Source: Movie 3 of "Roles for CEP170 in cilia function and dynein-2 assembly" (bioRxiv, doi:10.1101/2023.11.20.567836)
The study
The authors knock out CEP170, a protein of the sub-distal appendages of the mother centriole, in cultured mammalian cells and examine primary cilia, intraflagellar transport (IFT) and the IFT motor dynein-2.

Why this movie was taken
It is one of three example movies used to follow IFT live in wild-type and CEP170 knockout cells. The file name gives CEP170 knockout clone A2A5, made in mouse IMCD3 kidney cells expressing IFT88 tagged with three mNeonGreen copies. IFT88 is part of the IFT-B complex, so the signal (shown in grey) reports IFT material. Cells were serum starved for 24 h to induce cilia and imaged by TIRF at 37°C. Single panel showing one cilium; the authors state that they cannot tell tip from base in these movies. One frame every 100 ms, 300 frames, printed clock 0.0 to 29.9 s. Scale bar 2 µm; field about 10 µm wide.

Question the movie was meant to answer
How does IFT88 signal behave along the cilium of a cell lacking CEP170, in either direction, and how fast and how often does it move?

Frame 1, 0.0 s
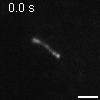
This kidney cell has built a primary cilium about 3 µm long without CEP170, and IFT88 already occupies its whole length, so sub-distal appendage CEP170 is not strictly needed to assemble a cilium or load it with IFT-B. The cilium is a microtubule axoneme sheathed in membrane, growing from the mother centriole. Because it makes no protein of its own, IFT trains must supply it: in other work, kinesin-2 hauls IFT-B and IFT-A polymers with their cargo to the tip, where the trains are remodelled, and dynein-2, carried out as passive cargo, then drives them home. Losing CEP170 could alter how trains or dynein-2 gather at the base and enter, so the test is whether IFT88 still runs both ways, at what speed and how often.

At this instant IFT88 is concentrated at both ends, as a compact spot at one and a longer patch at the other, with a dimmer, beaded shaft between them. The ends are probably the basal pool and the tip turnaround pool, but which is which cannot be told. The beads, including one just inside the compact spot, may be trains in transit or paused; one frame gives no direction. At typical IFT speeds of several tenths of a micrometre per second, a crossing should take several seconds.

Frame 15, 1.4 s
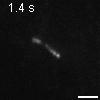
IFT88 material is probably being carried toward the compact end, so motor-driven transport seems to be running in at least one direction without CEP170. From about 0.5 s, a brighter stretch of the shaft shifts from mid-cilium toward that end, covering roughly 0.7 µm in about a second, and by 1.4 s several beads crowd just short of the compact spot. That pace suits an IFT train better than diffusion, but neighbouring beads merge, so the speed is approximate. Because tip and base are unknown, the motor could be kinesin-2 or dynein-2.

Next to the longer patch, the shaft signal falls by 0.2 s and stays low, leaving a stretch with little IFT88. That is probably too abrupt for a train simply leaving; the segment may have lifted out of the TIRF field. Both end pools stay in place, as expected of reservoirs, and a faint bead at the gap's edge hardly moves, so some material may be paused. No clear opposite run is visible yet.

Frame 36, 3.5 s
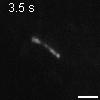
The IFT88 near the compact end probably arrives, merges with the end pool, and then some of it, or a separate train, moves back out. From 1.4 to about 2.4 s the crowded beads blend into the compact spot, as expected if the earlier run delivered its train there. By 3.2 s a dimmer notch separates the spot from the shaft, and by 3.5 s the strongest shaft signal lies roughly 0.4 µm farther from that end while the spot itself is dimmer. This is the first hint of transport in the opposite direction, but it is short, and overlapping trains could also redistribute the signal, so it gives no reliable speed.

The bead at the gap's edge stays put for the full two seconds, whereas a train at typical IFT speed would have travelled most of a micrometre. That strengthens the case for paused or anchored IFT88. The gap carries a faint bridge by 3.5 s, suggesting that the axoneme is continuous there. The longer patch persists with only flicker.

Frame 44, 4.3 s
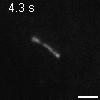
IFT88 probably continues away from the compact end as a motor-driven train, which turns the earlier hint into a followable run. The material that separated from the compact spot near 2.8 s lies just inside it at 3.5 s and reaches the mid-shaft by 4.3 s, roughly 0.7 µm in 1.5 s. That is about 0.45 µm/s, within the 0.3 to 0.7 µm/s reported for mammalian IFT (PMC4171540), though the train is elongated and its speed approximate. The compact end holds about a quarter less IFT88 than at 2.1 s, while the mid-shaft gains, as expected if the end pool supplied the train.

At the other end, the longer patch loses a little signal and a faint stretch reaches from it into the gap from about 3.6 s. This may be a second train starting in the opposite direction. The bead at the gap's edge remains distinct until about 4.0 s, then blends into the brighter shaft, so whether it was released or simply joined by passing material is unclear.

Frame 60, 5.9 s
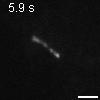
Two IFT88 trains probably pass each other in the mid-shaft, the first sign that both directions run at the same time along this CEP170-lacking cilium. At 4.4 s the outward train and a bead beside the gap are about 0.5 µm apart. They close, merge into one bright spot near 4.8 s, and by 5.4 s are two beads again, nearly 0.8 µm apart with a dim stretch between them. The inward-moving one covers about 0.9 µm in 1.2 s, roughly 0.8 µm/s. The other continues toward the longer patch at close to its earlier 0.45 µm/s. Each keeps its direction through the meeting, which favours passing, although two trains that met and turned back would look the same. In Chlamydomonas, outgoing and returning trains use different tubules of each doublet, which would let them pass (PMC5662288).

After the meeting, the inward bead stops about 0.8 µm short of the compact spot and holds there to 5.9 s, probably a pause. The outward bead keeps shifting into the old gap, which fills as it comes.

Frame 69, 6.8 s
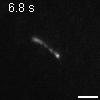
The outward train probably reaches the stretch beside the longer patch and begins to merge with that pool, completing a run that started at the compact end about 3 s earlier. Its bead is last distinct around 6.0 s, inside the old gap, then fades as signal there stays raised and the patch brightens slightly. By 6.8 s the patch's inner edge reaches roughly 0.3 µm farther down the shaft. That could be the outward train queuing to enter or a new train leaving; a slight change in the cilium's height in the TIRF field could add to either effect.

The compact spot becomes brighter from about 6.0 s. Some of the inward train that stopped short may have gone on to join it, although no bead is seen covering the last stretch. The bead left about 0.8 µm from that spot stays within 0.1 µm from 5.4 to 6.8 s, which supports a pause, since a train at typical speed would have moved several times farther.

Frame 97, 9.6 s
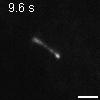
A train of IFT88 probably leaves the longer patch and runs toward the compact end, passing over other IFT88 that stays put. The patch's inner extension advances through the gap at about 7.0 s, lies near the mid-shaft around 7.4 to 7.6 s and reaches the bead nearer the compact end by about 8.0 s. That is roughly 1.3 µm in 1.3 s, about 1 µm/s, faster than usually reported for mammalian IFT, but this train is faint and its speed uncertain. The bead it meets brightens briefly at 8.0 s, then returns to its former level. By 8.8 s the compact pool is brighter and the shaft dimmer, as expected if the train went on and was delivered.

Two beads hold their places, one at the old gap's edge from about 8.0 to 9.1 s and one nearer the compact end for about 4 s in all. Both are probably paused trains or anchored IFT-B, and passing traffic does not clear them. From about 9.3 s the longer patch dims slightly as signal extends from it into the gap, so another train is probably departing.

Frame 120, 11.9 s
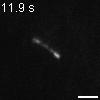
A train of IFT88 runs toward the compact end along almost the whole shaft, strong evidence that a motor can carry IFT-B without CEP170. The extension seen at 9.6 s was its start: it leaves the longer patch, passes the old gap's edge near 10.5 s, fills the shaft between the two bead sites at 11.1 s and stands as a bright bead about 0.7 µm from the compact spot at 11.5 s. By 11.9 s it touches the spot and elongates it. The path is close to 2 µm in about 2.4 s, an average near 0.8 µm/s, slightly above the 0.3 to 0.7 µm/s reported for mammalian IFT (PMC4171540).

The bead that had been held nearer the compact end for about 5 s disappears from its site around 10.8 s, just ahead of the train, so it was probably paused rather than permanently anchored. The longer patch loses about a fifth of its signal while the compact end gains, which fits transfer between pools better than bleaching. From about 11.2 s a fainter bead follows from the patch into the gap.

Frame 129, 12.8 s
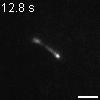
The train seen at 11.9 s finishes its run by joining the compact-end pool, and a second one follows. The stretched spot shortens as its inner arm fades, and by 12.8 s it is round and clearly brighter, holding about a third more IFT88 than at 10.8 s. This fits delivery of a train to that pool, although that end settling deeper into the TIRF field could add brightness.

Behind it, the fainter bead that left the longer patch near 11.2 s moves the same way, about 0.3 µm between 12.0 and 12.6 s, before blurring into the shaft signal. That is roughly 0.5 µm/s, a typical IFT pace but slower than the train ahead of it. The stretch behind it dims while the longer patch stays in place, so the cilium as a whole is not sliding. Successive trains can therefore probably run this way within about two seconds of each other without CEP170; kinesin-2 or dynein-2 could be driving them. No opposite run is clear here.

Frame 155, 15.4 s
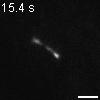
IFT88 is probably being rearranged at the compact end after the recent arrivals, perhaps as a train is remodelled for the return trip, but no full departure is seen. The round, bright pool of 12.8 s dims by 13.7 s, then stretches into the shaft from about 14.1 s. By 15.4 s its brightest part lies about 0.15 to 0.2 µm farther in. A freely running train would have covered several times that distance, so this material is probably waiting or loading. A newly arrived train queuing to enter fits too, since the stretch at 11.9 s resolved that way. The pool's outer edge also draws in slightly, so a small tilt in the TIRF field may contribute.

At the longer patch, a faint inner extension appears by 14.1 s and hardly advances, while the thin stretch beyond it persists. The mid-shaft clusters stay in roughly the same region, again favouring paused or anchored IFT88. No new run gives a speed here.

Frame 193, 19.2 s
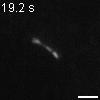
The compact-end pool probably loosens and releases IFT88 into the shaft, though no train can be followed out of it. Its bright core fades after about 16.0 s and becomes a longer, more even patch, still stretched at 19.2 s, with a dark notch separating it from the mid-shaft cluster. The pool loses about a fifth of its signal over this interval while the shaft gains a similar amount. The longer patch falls much less, so bleaching alone does not explain the change. Slow loading or remodelling of material for departure fits, although slight bending or tilt of that end, whose outer edge draws in, could contribute.

The shaft is smoother from 16.7 s, and by 17.3 to 17.9 s faint signal spans the thin stretch beside the longer patch. Trains crossing in either direction could do this, as could that segment settling into the TIRF field. By 19.2 s the mid-shaft cluster is distinct again and brighter, either paused IFT88 that has gained material or trains gathering there. This interval gives no speed.

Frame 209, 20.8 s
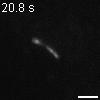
IFT88 probably moves in both directions at once next to the compact end, with one train heading in while other material comes out. The mid-shaft cluster, held in place until about 19.4 s, advances toward the compact end, slowly at first, by about 0.4 to 0.5 µm by 20.7 s. That averages near 0.4 µm/s, typical of IFT, and suggests a paused train resuming its run. Over the same seconds the compact pool's stretched inner part dims from about 20.0 s and the notch beside it fills, which fits the slow release suggested at 19.2 s finally sending material outward.

By 20.8 s the two overlap in one bright bead about 0.6 µm from a dimmer pool. While they overlap, which IFT88 belongs to which train cannot be told, and a single cluster sliding in while the pool loses height in the TIRF field remains possible. The pool is about a fifth dimmer than at 19.2 s, but the longer patch has not dimmed, so general bleaching is a poor explanation. The thin stretch beside the patch only flickers.

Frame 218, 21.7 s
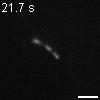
Two IFT88 trains probably separate after meeting beside the compact end, one running outward and the other into the pool, so both directions again operate together without CEP170. The bright bead of 20.8 s splits at about 21.1 s. Its outward part becomes an elongated cluster centred roughly 0.4 µm farther from the compact end by 21.7 s, about 0.45 µm/s and similar to the outward run at 3 to 6 s. The inward part crosses the compact pool's inner arm and reaches its outer part by 21.7 s, about 0.75 µm in 0.9 s, or roughly 0.8 µm/s.

The inward part carries on the line of the cluster that was advancing from 19.4 s, and the outward part that of the material leaving the pool, which favours trains passing each other. Two trains that met and reversed would look alike. The widening notch between them is then shaft that both have left. The longer patch only flickers.

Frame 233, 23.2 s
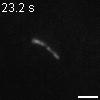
The outward train carries on from the mid-shaft to the longer patch, so IFT88 can be followed along most of the cilium in this direction without CEP170. The front of the 21.7 s cluster reaches into the thin stretch by 22.4 s, and signal bridges that stretch at 22.7 s. By 23.0 s a bead lies against the patch while the shaft behind it has emptied. The low-signal site has therefore moved from ahead of the material to behind it, which a segment simply settling into the TIRF field would not explain well. From the split near 20.8 s the train covers about 1.3 µm in 2.6 s, a steady 0.5 µm/s. Material leaving the patch could contribute to the bridge.

A smaller bead stays near the cluster's usual site, so part of that IFT88 was probably left behind or paused while most moved on. With the inward runs, this supports both motor directions operating without CEP170. The compact pool dims slightly and its notch partly refills by 23.2 s, perhaps through another release.

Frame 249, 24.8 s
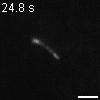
The longer patch takes in the train seen beside it at 23.2 s, which completes the run away from the compact end. The bead against the patch merges into it by 23.5 to 23.7 s, and the patch gains signal as the adjoining stretch loses it. It is shorter and more compact by 24.8 s. This fits IFT88 joining an end pool, perhaps for remodelling, although slight settling into the TIRF field could add brightness.

The bead left at the mid-shaft site probably resumes movement the opposite way. It holds its place until about 23.7 s, then lies roughly 0.5 µm nearer the compact end by 24.5 s, about 0.6 to 0.7 µm/s. That favours a paused train over permanently anchored IFT88, although neighbouring beads blur its identity. The same train is probably what brightens the compact pool's inner part at 24.8 s, with dimmer signal left behind in the shaft. Both directions therefore probably operate close together in time without CEP170.

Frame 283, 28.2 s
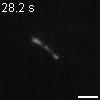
IFT88 moves both ways in turn: a faint train probably heads outward, then a new one leaves the longer patch toward the compact end. The material brightening the compact pool's inner part at 24.8 s joins it by 25.4 s, supporting an arrival. Meanwhile, a separate elongated bead in the mid-shaft advances toward the longer patch, by roughly 0.4 to 0.5 µm between 25.4 and 26.5 s. That is about 0.4 µm/s, typical of IFT, though the bead is dim and its changing shape limits the estimate. It then lingers near the old gap's edge, and no bead is seen reaching the patch.

From about 26.9 s the patch grows an inner arm that reaches into the thin stretch by 27.4 s and then detaches. By 28.2 s a bead stands out in the mid-shaft while the arm is shorter. The sequence from patch to shaft fits a train departing toward the compact end, about 0.9 µm in 1.3 s, near 0.7 µm/s, which may pick up or pass the lingering material. Both end pools persist.

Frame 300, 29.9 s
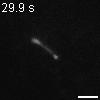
The train of IFT88 that left the longer patch completes its run toward the compact end, one of the clearest in this movie and good evidence that a motor still hauls IFT-B without CEP170. The bead that stood out at 28.2 s shifts step by step along the shaft, about 0.7 µm by 29.3 s, or 0.6 to 0.7 µm/s. With its departure near 26.9 s, it has crossed nearly the whole shaft, about 1.75 µm, in 2.6 s. By 29.6 s it is no longer distinct from the compact pool, which becomes rounder and slightly brighter by 29.9 s, as expected if the train was delivered for remodelling or recycling.

Only dim signal remains at the mid-shaft site, so IFT88 that lingered there was probably paused rather than permanently anchored. The longer patch persists. Overall, IFT probably runs both ways in this cilium, but without tip or base identity, and with a single cilium, neither motor assignment nor a CEP170 effect on speed or frequency can be judged.

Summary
A primary cilium makes no protein of its own, so it depends on IFT trains. In other work, kinesin-2 carries them to the tip and dynein-2 brings them back. This kidney cell, lacking CEP170, has built a cilium about 3 µm long with IFT88 along it and pools at both ends, probably the base and the tip turnaround site. IFT88 ran toward the compact end (inward) from about 0.4 s, and an outward train left that end near 2.8 s. Around 4.8 s this train probably passed an inward one in mid-shaft, then reached the longer patch side by about 6 s. Inward trains, some faint, followed near 7, 9.3 and 11.2 s, leaving a round, bright compact pool at 12.8 s. That pool then loosened, and IFT88 accumulated in the shaft. Near 20.8 s a second probable crossing sent one train into the compact pool and another to the longer patch, which it joined by 23.7 s. A bead then ran inward from 23.7 s, a fainter one outward from 25 s, and a last inward train crossed nearly the whole shaft from 26.9 to 29.5 s. Between runs, IFT88 often lingered in mid-shaft, one bead for about 5 s.

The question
The movie answers this partly. IFT88 runs both ways without CEP170. I count about six fairly clear inward runs in 30 s, plus two or three faint ones, and two clear outward runs plus one faint one. Most clear inward runs moved at about 0.6 to 0.9 µm/s; the one near 20 s started at about 0.4. Outward runs moved at about 0.4 to 0.5 µm/s. Earlier reports for mammalian IFT span 0.3 to 0.7 µm/s (PMC4171540). Two inward trains, at 9.3 to 11.7 s and 26.9 to 29.5 s, can be followed along nearly the whole shaft. Overlap makes the counts minimum estimates. The study's example wild-type cilium also shows runs in both directions, but one cilium each, with tip and base unknown, cannot give anterograde and retrograde rates or a CEP170 effect.

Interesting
First, IFT88 repeatedly lingers at mid-shaft sites while other trains probably pass, then apparently leaves. Trains may pause at an obstacle, change motors or exchange cargo there. I am fairly sure of the lingering but unsure of its cause. The example wild-type cilium and the other knockout clone also show mid-cilium lingering, so it need not come from losing CEP170. Kymographs from many cilia, with single-molecule photoactivation, would test for preferred sites.

Second, the compact pool gains about a third as trains arrive by 12.8 s, then falls to about half that level by 22 s, while the shaft gains and later the longer patch does too. Batches of IFT88 probably arrive, are remodelled and leave. Bleaching alone is unlikely, because the longer patch ends as bright as it began, but only part of the loss is accounted for, so exit from the cilium or a change in TIRF height may contribute. Confidence is moderate. A membrane reference and local photobleaching would separate these.

Third, inward trains are mostly faster than outward ones. The two directions use different motors, so this could be a motor difference. Confidence is low, with few trains from one cilium. A base marker would say which motor is the faster, and many cilia would show whether CEP170 matters.

